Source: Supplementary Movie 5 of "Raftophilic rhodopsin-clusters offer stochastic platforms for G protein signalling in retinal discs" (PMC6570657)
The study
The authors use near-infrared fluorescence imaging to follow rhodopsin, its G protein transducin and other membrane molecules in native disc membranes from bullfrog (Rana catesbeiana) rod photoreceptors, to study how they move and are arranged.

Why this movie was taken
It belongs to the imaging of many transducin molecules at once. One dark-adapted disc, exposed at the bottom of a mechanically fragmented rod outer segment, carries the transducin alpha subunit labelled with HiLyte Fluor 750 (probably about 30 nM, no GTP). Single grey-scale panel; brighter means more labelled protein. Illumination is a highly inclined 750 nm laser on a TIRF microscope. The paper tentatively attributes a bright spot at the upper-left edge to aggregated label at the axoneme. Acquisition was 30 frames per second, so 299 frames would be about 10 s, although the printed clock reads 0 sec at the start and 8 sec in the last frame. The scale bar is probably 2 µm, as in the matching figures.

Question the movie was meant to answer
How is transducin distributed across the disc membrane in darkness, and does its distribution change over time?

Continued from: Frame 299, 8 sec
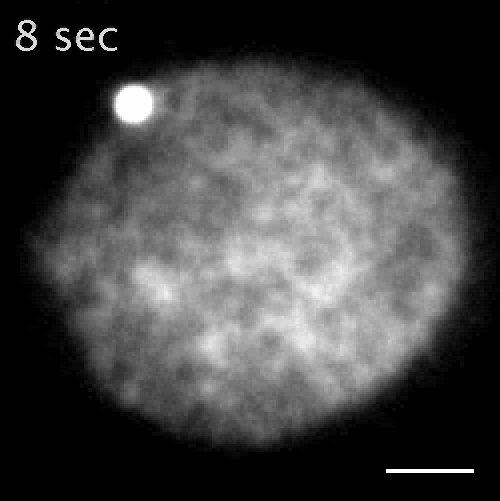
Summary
In a dark rod, transducin waits as a GDP-bound αβγ heterotrimer anchored by lipids to the cytoplasmic face of the disc, where lateral movement brings it into contact with rhodopsin. On this disc, labelled transducin alpha covers the whole membrane throughout, but unevenly. At 0 sec, alpha-rich patches merge over the centre. By 2 sec, the label is concentrated in a zone about 2 µm wide right of centre; at 5 sec, in a smaller central zone and a compact patch partway to the margin. At 6 and 8 sec, it forms a finer mesh with smaller clusters. Most patches changed shape, dissolved or re-formed within tenths of a second, while the disc edge and the presumed axonemal aggregate stayed put. Finer variations faded faster than broad ones, at a pace matching lateral diffusion of about 0.3 to 0.6 µm²/s, close to rhodopsin's own mobility in amphibian discs [PMC2736152]; exchange with solution may contribute. One small cluster behaved differently, staying compact for about 0.8 s. More slowly, the disc dimmed by about a quarter, least at one flank's margin, which brightened.

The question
In darkness, transducin is spread over the whole disc with dense patches and sparse gaps, and this arrangement changes continually. The movie answers clearly that the distribution changes: the dense zones at 0, 2, 5, 6 and 8 sec differ in position and shape on a stationary disc, and fixed illumination cannot explain that. Most of the turnover resembles what freely diffusing molecules would give by chance. Part of the pattern does not: some places stayed richer or poorer from one quarter of the movie to the next, more than simulated free diffusion produces, although uneven illumination or label beneath the disc could contribute. It only partly answers how transducin is distributed, because illumination could produce the central excess, saturation hides early differences, and a labelled subset may exaggerate crowding. The movie does not show what forms the lasting patches, or whether they depend on darkness, because there is no light-activated comparison.

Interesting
1. Transducin beside the axonemal spot was sparse and became sparser, from about 0.9 to under 0.75 of the disc average, while the opposite flank's margin rose by about a tenth. I am confident of the pattern, but not its cause: label may have shifted slowly, or illumination or disc tilt changed. Imaging a uniform lipid dye on the same disc, and rotating the sample relative to the beam, would separate these.

2. One cluster about 0.6 µm wide, partway to the margin between about 5 and 6 sec, was the sharpest or nearly the sharpest on the disc for about 0.8 s and crept only 0.5 µm. Chance clusters in simulated free diffusion at 0.3 to 0.5 µm²/s usually stayed so prominent for under 0.4 s, and never for more than about 0.5 s. Retention by inactive rhodopsin or lipid domains is possible, as is a small label aggregate; my confidence in the persistence is good, in the cause low. Imaging single transducin molecules with labelled rhodopsin, or after cholesterol depletion, would test it.

3. The disc's label fell by about a tenth in the first few tenths of a second and by about a fifth more by 8 sec, unevenly across the disc. Bleaching is likeliest, but it would not by itself brighten one margin, and transducin could also be leaving the membrane; the saturated spot cannot serve as a reference. Varying laser power and adding dark intervals would distinguish light-dependent loss from dissociation.

